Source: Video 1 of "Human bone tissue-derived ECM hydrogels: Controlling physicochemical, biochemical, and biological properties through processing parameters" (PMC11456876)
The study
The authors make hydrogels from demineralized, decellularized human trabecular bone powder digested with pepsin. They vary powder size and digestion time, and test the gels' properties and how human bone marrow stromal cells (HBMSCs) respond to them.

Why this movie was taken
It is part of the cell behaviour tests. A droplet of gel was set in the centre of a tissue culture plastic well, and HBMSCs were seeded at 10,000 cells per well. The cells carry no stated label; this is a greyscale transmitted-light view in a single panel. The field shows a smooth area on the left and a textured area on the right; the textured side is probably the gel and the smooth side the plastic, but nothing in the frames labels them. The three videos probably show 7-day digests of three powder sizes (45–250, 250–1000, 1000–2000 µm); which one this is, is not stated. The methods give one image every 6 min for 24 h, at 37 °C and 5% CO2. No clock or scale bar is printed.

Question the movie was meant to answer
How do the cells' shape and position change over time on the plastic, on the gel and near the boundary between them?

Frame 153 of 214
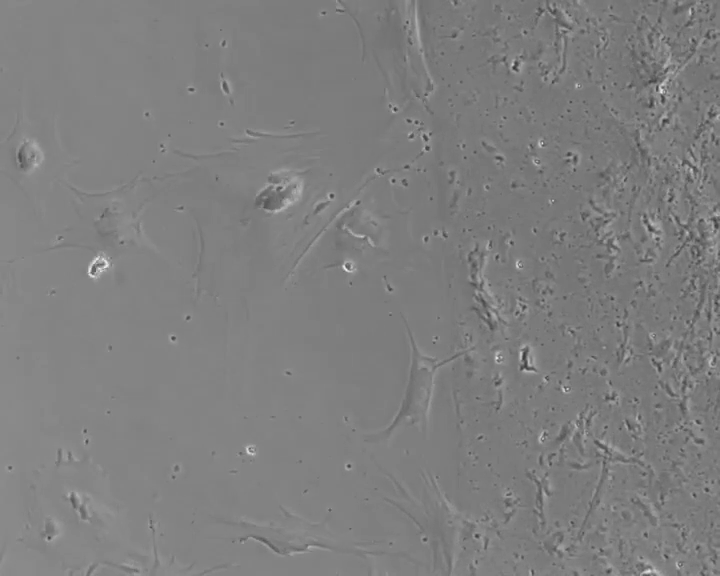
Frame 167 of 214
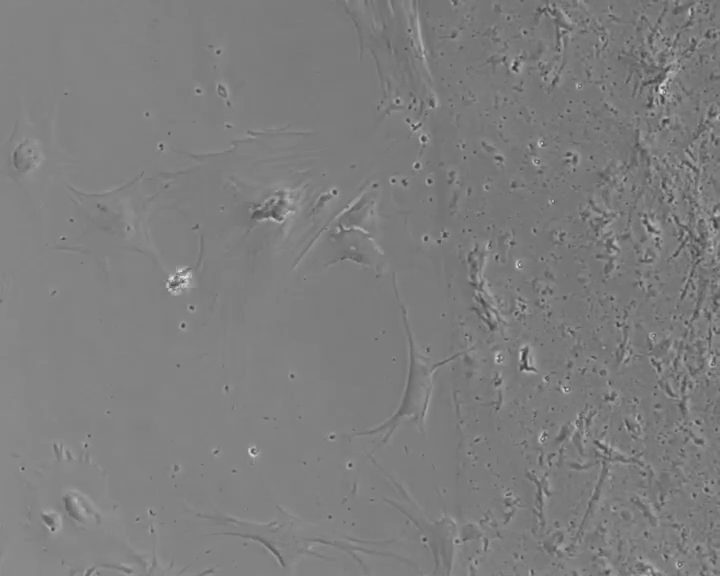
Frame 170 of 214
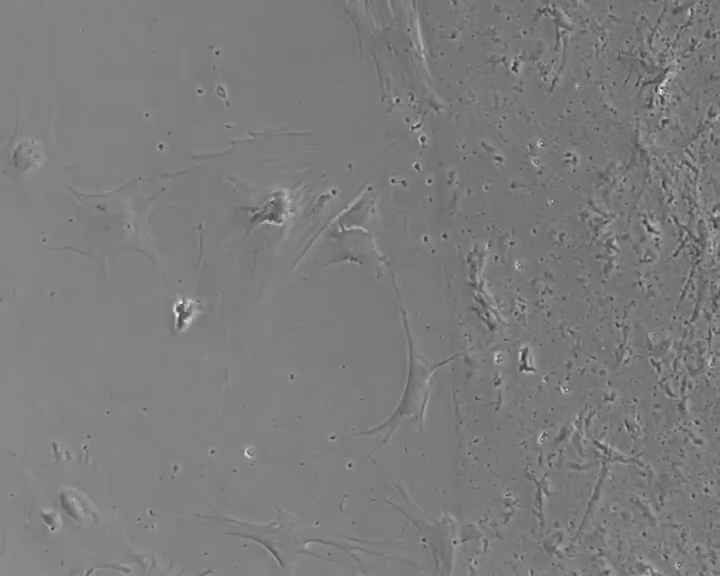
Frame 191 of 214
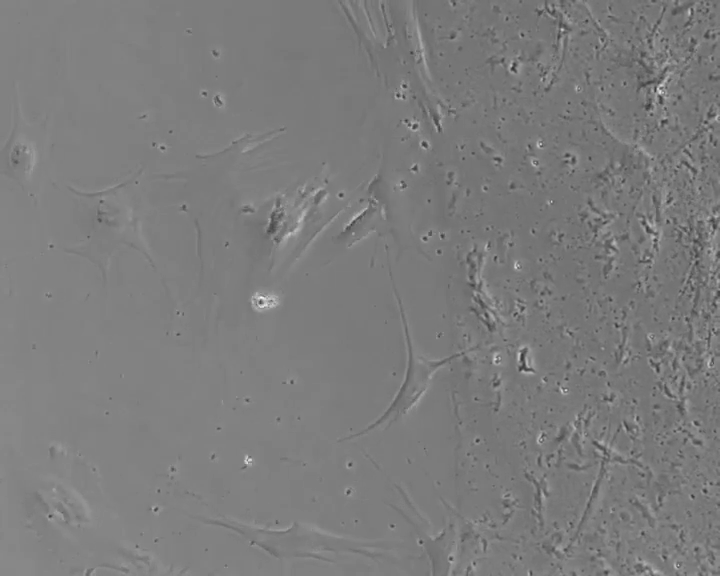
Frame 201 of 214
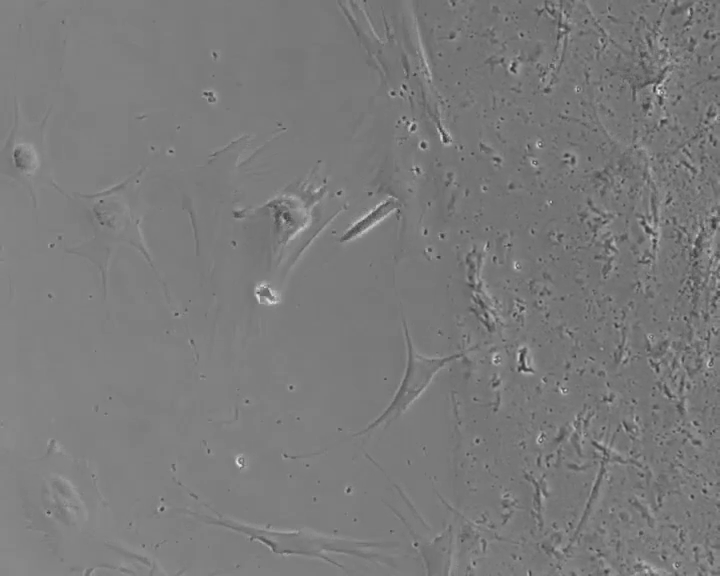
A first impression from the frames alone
Two cells of the pair end as one visible body: merger, engulfment, loss, or one hidden thin cell. At frame 153 the pair is still two objects: a thin spread upper cell with a fold and a small bright rounded lower cell. By 165 the round body is gone and one folded sheet occupies the place. By 195-201 only a narrow bar is visible, and by 214 a single bright sphere. The notes call the disappearance late spreading, but the contact sheets do not show a separate second cell afterward. One cell may have thinned beyond detection or left. Cell-in-cell uptake or fusion would also turn two into one and could explain why a cell that stayed round for about 16 h vanished within a few frames. The final recoil may therefore involve more than one cell's material.

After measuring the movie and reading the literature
Two touching cells separate; no sign of merging
In one pair of bone marrow cells, what looked like two cells becoming one is more probably a late-flattening cell and a very thin neighbour moving apart, because a faint nucleus-like disc can be followed from the thin cell towards the gel while the rest of the pair shrinks into a bar and then a ball.

The decisive test, counting labelled nuclei in the bar and sphere, cannot be run here, and no second nucleus was clear in either. What follows concerns one pair.

The first reader saw two touching cells become one body and asked whether they merged, one ate the other, one left, or one became too thin to see. The last option fits best: the pair separates.

The lower cell stays round until about frame 160, about 16 h at the stated interval. Its bright area falls from 462 px at frame 97 to 128 at 153 and 5 at 161. It sits on the border of a faint sheet, flattens in place, and leaves a bright granule in the sheet. Two of two isolated cells measured in this movie lose their bright form just as fast when they spread, so a sudden disappearance needs no engulfment. One of two other movies, mmc4, shows the same first step: about 400 px until frame 62, then 6 at frame 80. In mmc3 the plastic-side cells had nearly all spread early.

The upper cell is the one the contact sheets lose. It contains a pale disc with a dark dot, like a nucleus with a nucleolus, which moves from (377,224) at frame 147 to (413,185) at 214. The disc is paler than its surround in 30 of 30 frames tested and stands above nearby control dots. It lies beside the bar and then the sphere. The weak point is frames 188-192, where it passes a debris clump: the backward trackers jump to the debris. A list of all dark dots shows the disc's dot as a separate peak beside the clump in every frame from 186 to 192, so I accept the link.

The sheet narrows to a bar and rounds up between 211 and 212. The sphere measures 349-384 px against 283-520 for the lower cell alone and 720 for the upper at frame 1. This is weak evidence against two cells' material.

So two objects can be followed to the end, which meets the first reader's refutation. Which object is which cell is inferred, and part of the sheet existed before the round body flattened. Clearance of a dying cell remains the main rival. Why the cell waited and why it recoiled are untested; contact is not a proven trigger, since 2 of 4 long-round cells flattened and one that reached a neighbour did not.

The paper shows the final sphere uncommented in Fig. 8b. Rapid, variable spreading is known in fibroblasts (PMC6310885); MSC fusion and entosis leave two nuclei or a vacuole (PMC5101832), neither seen here. Ordinary, and of low interest.

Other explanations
1. Clearance of a dying round cell or large fragment, the bar and sphere being cytoplasm of another cell (about 9%). For: shrinkage over about 60 frames, granular remnant, no second nucleus clearly seen. Against: about 100 frames of kept area and shape changes; the sheet contracts where the body sat.
2. Engulfment or entosis by the upper cell (about 6%). For: gradual shrinkage, leftover granule. Against: it flattens on the outer border, no round vacuole, and the nucleus-like disc leaves while the granule stays.
3. The pale disc belongs to another thin cell, or the track swaps identity at 188-192 (about 5%). For: backward trackers swap to debris. Against: disc dot and debris are separate peaks in every frame 186-192; dot inside the upper cell's outline from about f124.
4. Fusion (about 3%). Against: disc separates from the bar; one-cell sphere. Brief joining is not excluded.
5. Round cell detached and left (about 2%). Against: seen to flatten in place at 156-162.

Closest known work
Nearest: PMC6310885 (opened at passages). Fibroblast spreading has a fast (5-20 min) and a slow (30-120 min) phase and varies widely between cells; cells without microtubules can stay round for long and re-round. Same: a round cell flattens quickly. Differs: untreated stromal cell, about 16 h delay, touching a neighbour. What is left as new is only this one long delay beside a neighbour, with cause untested.
PMC5101832 (opened at passages): mouse MSCs fuse with, or are entered by, embryonic stem cells, giving two nuclei in one cytoplasm or a cell in a large vacuole; neither is seen here.
PMC7864402 (opened at passages): fibroblasts take up added heat-killed cells at low rates (1.01% of Tenon's fibroblasts at 4 h).
PMC6447157 (opened at passages): single-cell time-lapse of marrow stromal colonies; no such pair event in the passages read.

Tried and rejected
Low-frequency haze centroid: drawn to bright edges. Temporal-change maps: did not outline the thin cell. Bright-granule track after f176: hops to the sheet edge. Dot strength alone: not distinctive. Backward dot track and dot-free disc track: captured by debris at 188-192, reported as evidence against. Sphere size: threshold-dependent. Pair area at frames 4-7: both cells merged in the mask, not used. Contact as the trigger for late spreading: counted, not supported (2 of 4 long-round cells flattened, one touching cell did not).

